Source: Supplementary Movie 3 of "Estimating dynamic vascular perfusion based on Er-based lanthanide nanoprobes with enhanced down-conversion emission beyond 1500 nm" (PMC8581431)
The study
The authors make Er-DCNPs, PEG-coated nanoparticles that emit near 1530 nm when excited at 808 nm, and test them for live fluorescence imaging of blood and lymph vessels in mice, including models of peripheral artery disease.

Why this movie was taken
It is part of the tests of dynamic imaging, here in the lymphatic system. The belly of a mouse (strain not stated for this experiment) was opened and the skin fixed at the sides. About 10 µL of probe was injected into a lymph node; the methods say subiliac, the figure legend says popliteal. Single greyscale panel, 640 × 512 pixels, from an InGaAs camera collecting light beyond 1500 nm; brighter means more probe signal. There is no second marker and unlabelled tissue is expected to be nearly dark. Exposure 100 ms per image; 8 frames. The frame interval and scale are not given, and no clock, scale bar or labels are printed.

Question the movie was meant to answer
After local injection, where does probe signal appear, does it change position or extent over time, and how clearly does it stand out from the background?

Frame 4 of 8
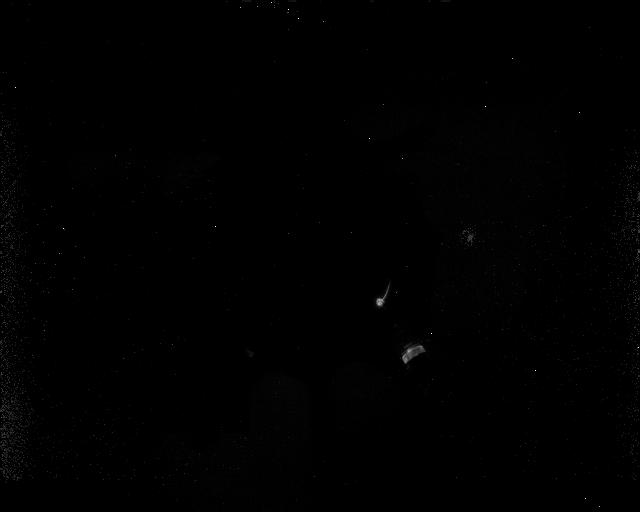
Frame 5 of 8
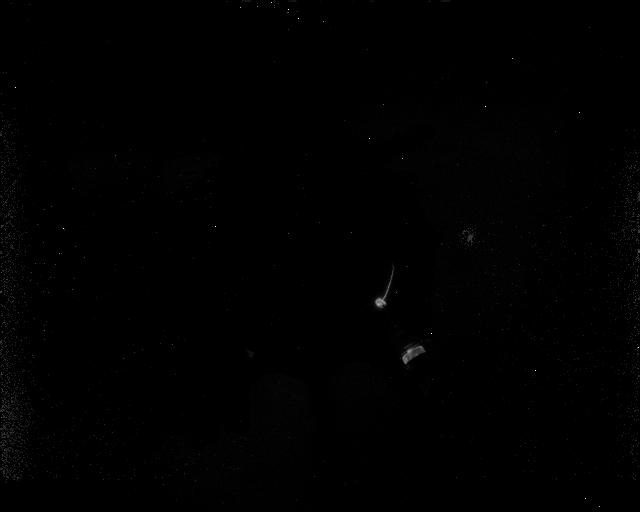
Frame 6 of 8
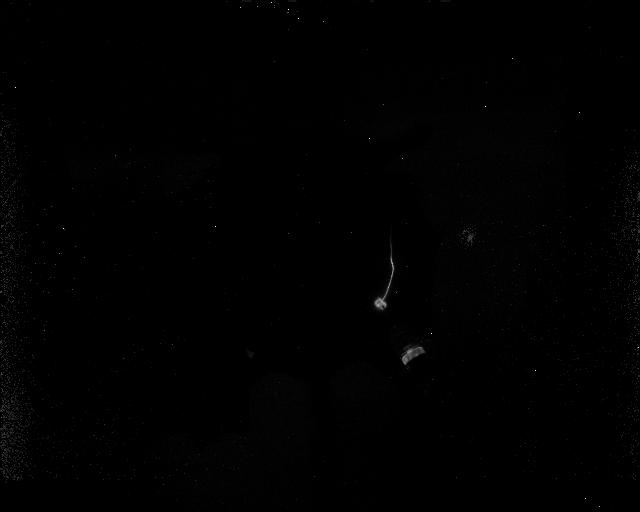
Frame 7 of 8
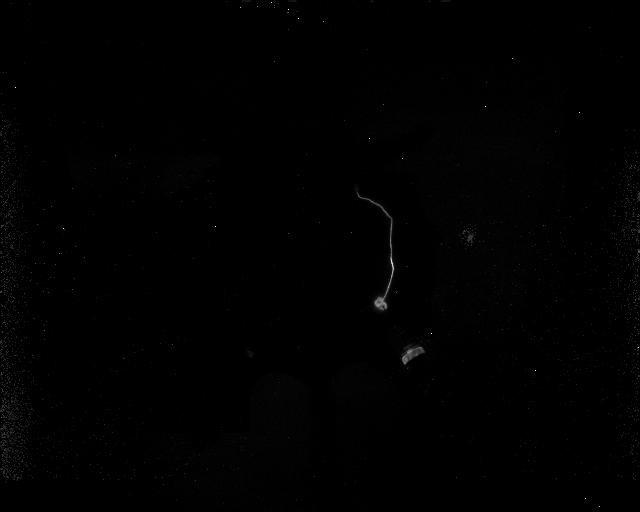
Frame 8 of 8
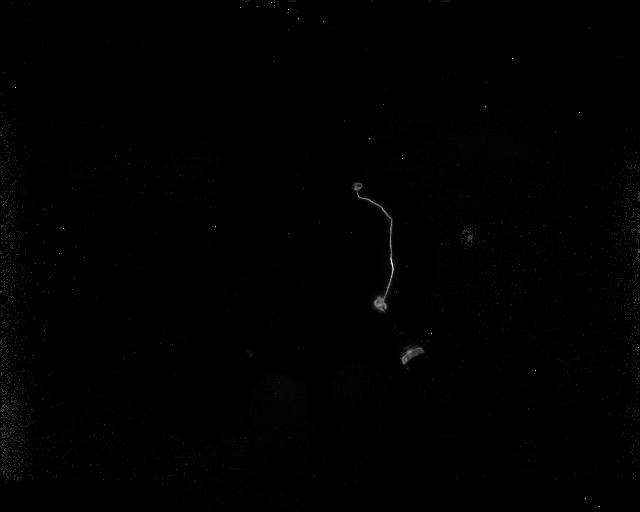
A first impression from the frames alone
A ring with a dark centre appears at the vessel's end: probable rim-first filling of a second node. Frames: the line ends in a weak haze in frame 7 and in a small ring, brightest where the vessel enters, in frame 8. Established: lymph enters a node by afferents into the subcapsular sinus before it percolates past the cell-packed cortex. Inference: the probe has reached a downstream node, probably the proper axillary, and outlines its sinus first. If so, one wide-field emission channel resolves the early order of compartment filling in a small node without sectioning. The ring is only a few pixels wide and is seen clearly in one frame, so a tight vessel loop is not excluded.

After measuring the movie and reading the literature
Tiny ring where lymph tracer reaches next node
In the last frame of one movie, tracer running up a mouse lymph vessel ends in a roughly 2 mm spot with a darker centre, most likely the next lymph node, but one coarse frame cannot show that the node's outer channel filled first, and that order was already published for this route.

When tracer is pushed into a mouse's subiliac node it leaves along one long vessel towards the armpit. In this movie the bright line lengthens until frame 7, where its tip is a haze, and in frame 8 it ends in a small spot with a dark middle. The first reader proposed a second node filling from its rim inward. The test that would decide this, later frames or a section, does not exist here, and the shape fits did not single out a shell.

The spot and its darker middle are seen, in 1 of 8 frames and in 1 node. The summed signal goes from 0 (frames 1-6) to 481 and then 4564. The enclosed dip is 27 grey levels. No such dip appears in 8 of 8 frames of a static bright crescent or in 58 of 58 readings of two bright blobs in Movie 2, and JPEG recompression does not make one. Against it, residuals from the crescent pasted on a solid disc gave an equal dip in 4.8-8.6% of trials, and it shrinks to 10 after 3 x 3 smoothing. The hole is probably real, but it is close to the limit of resolution.

That the spot is a node is likely. The paper marks it as the end point, it is about 2 mm wide (inferred), and Scheme 1 shows a compact body there, far wider than the vessel. A study of this route found flow to the proper, not the accessory, axillary node, so the first reader's name is probably right.

That the sinus filled first is untested. A shell, a disc and a loop fit almost equally. The injected node, filled by needle, also gains a darker core while its edge brightens, so a dark middle is not specific to entry by an afferent vessel. Scheme 1, probably a later moment, shows a mostly filled body with a faint dim patch, but at half scale frame 8 would also look nearly solid. I give 50% to rim-first filling, 27% to other uneven filling, 16% to noise or compression and 7% to a curl.

The biology is in print. After subiliac injection, live ultrasound showed the marginal sinus of the proper axillary node first and deeper parts later, and dye with histology agrees. So resolving this order live, without sectioning, is not new. What is left is a faster optical glimpse of a known event, in one animal and one frame, during an injection that may itself drive the flow.

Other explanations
1) Uneven filling that is not sinus-first (lobules, branching end vessels, a follicle, hilum or fat): about 27%. For: in the injected node the core falls 132, 121, 107, 95, 81 over frames 4-8 while an edge point rises 31, 75, 99, 102, 107, with enclosed dips of 18, 6, 24, 22, 22, without entry by afferents. Against: nothing specific.
2) Noise or compression made the hole in a real solid spot: about 16%. For: 4.8-8.6% false-hole rate with crescent residuals, one frame, block edges, unknown codec. Against: 0 of 8 crescent frames and 0 of 58 blob readings; JPEG test; Scheme 1 has a dim patch in a similar upper position, though it is recoloured artwork.
3) A vessel curl or dive: about 7%. For: hook-like shape, weak left closure. Against: worst fit; compact wide body in Scheme 1.
4) Saturation roll-over: under 1% (peak 117 of 255).

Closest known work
Nearest: PMC6744402 (opened). Contrast liposomes injected into the mouse subiliac node appear first in the marginal sinus of the proper axillary node at about 60 s, then in deeper sinuses and cortex, by live ultrasound. Same route and order; differs in MXH10/Mo-lpr mice with swollen nodes, a 50 uL/min pump, and ultrasound.
PMC5007471 (opened): dye from the subiliac node fills the marginal sinus of the proper axillary node, with histology; states there is no route from subiliac to accessory axillary node, so the source paper's name is probably wrong and the first reader's 'proper axillary' right.
PMC5897414 (opened): one-way unbranched inguinal-to-proper-axillary vessel, near-infrared liposomes.
PMC9251010 (opened): afferents open into the subcapsular sinus; tracer can sit in a belt or in one lobule, which supports uneven filling.
Left as new: at most a faster optical glimpse, in one frame, of a known order.

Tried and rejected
Model fits (shell, disc, ball, loop) do not separate the explanations. The first hole detector (3 or more pixels at depth 20) missed the ring; a local version found it. Crescent residuals without registration gave a 70% false-hole rate; the crescent drifts by up to about 2 pixels, and after registration the rate is 4.8-8.6%, still higher than my first noise test suggested, so I raised the artefact rival from 10 to 16%. Fig 4G and Scheme 1 are too coarse to test the centre's filling. A check returned nothing and the end of a check was cut, so the noise test was rerun in a check.

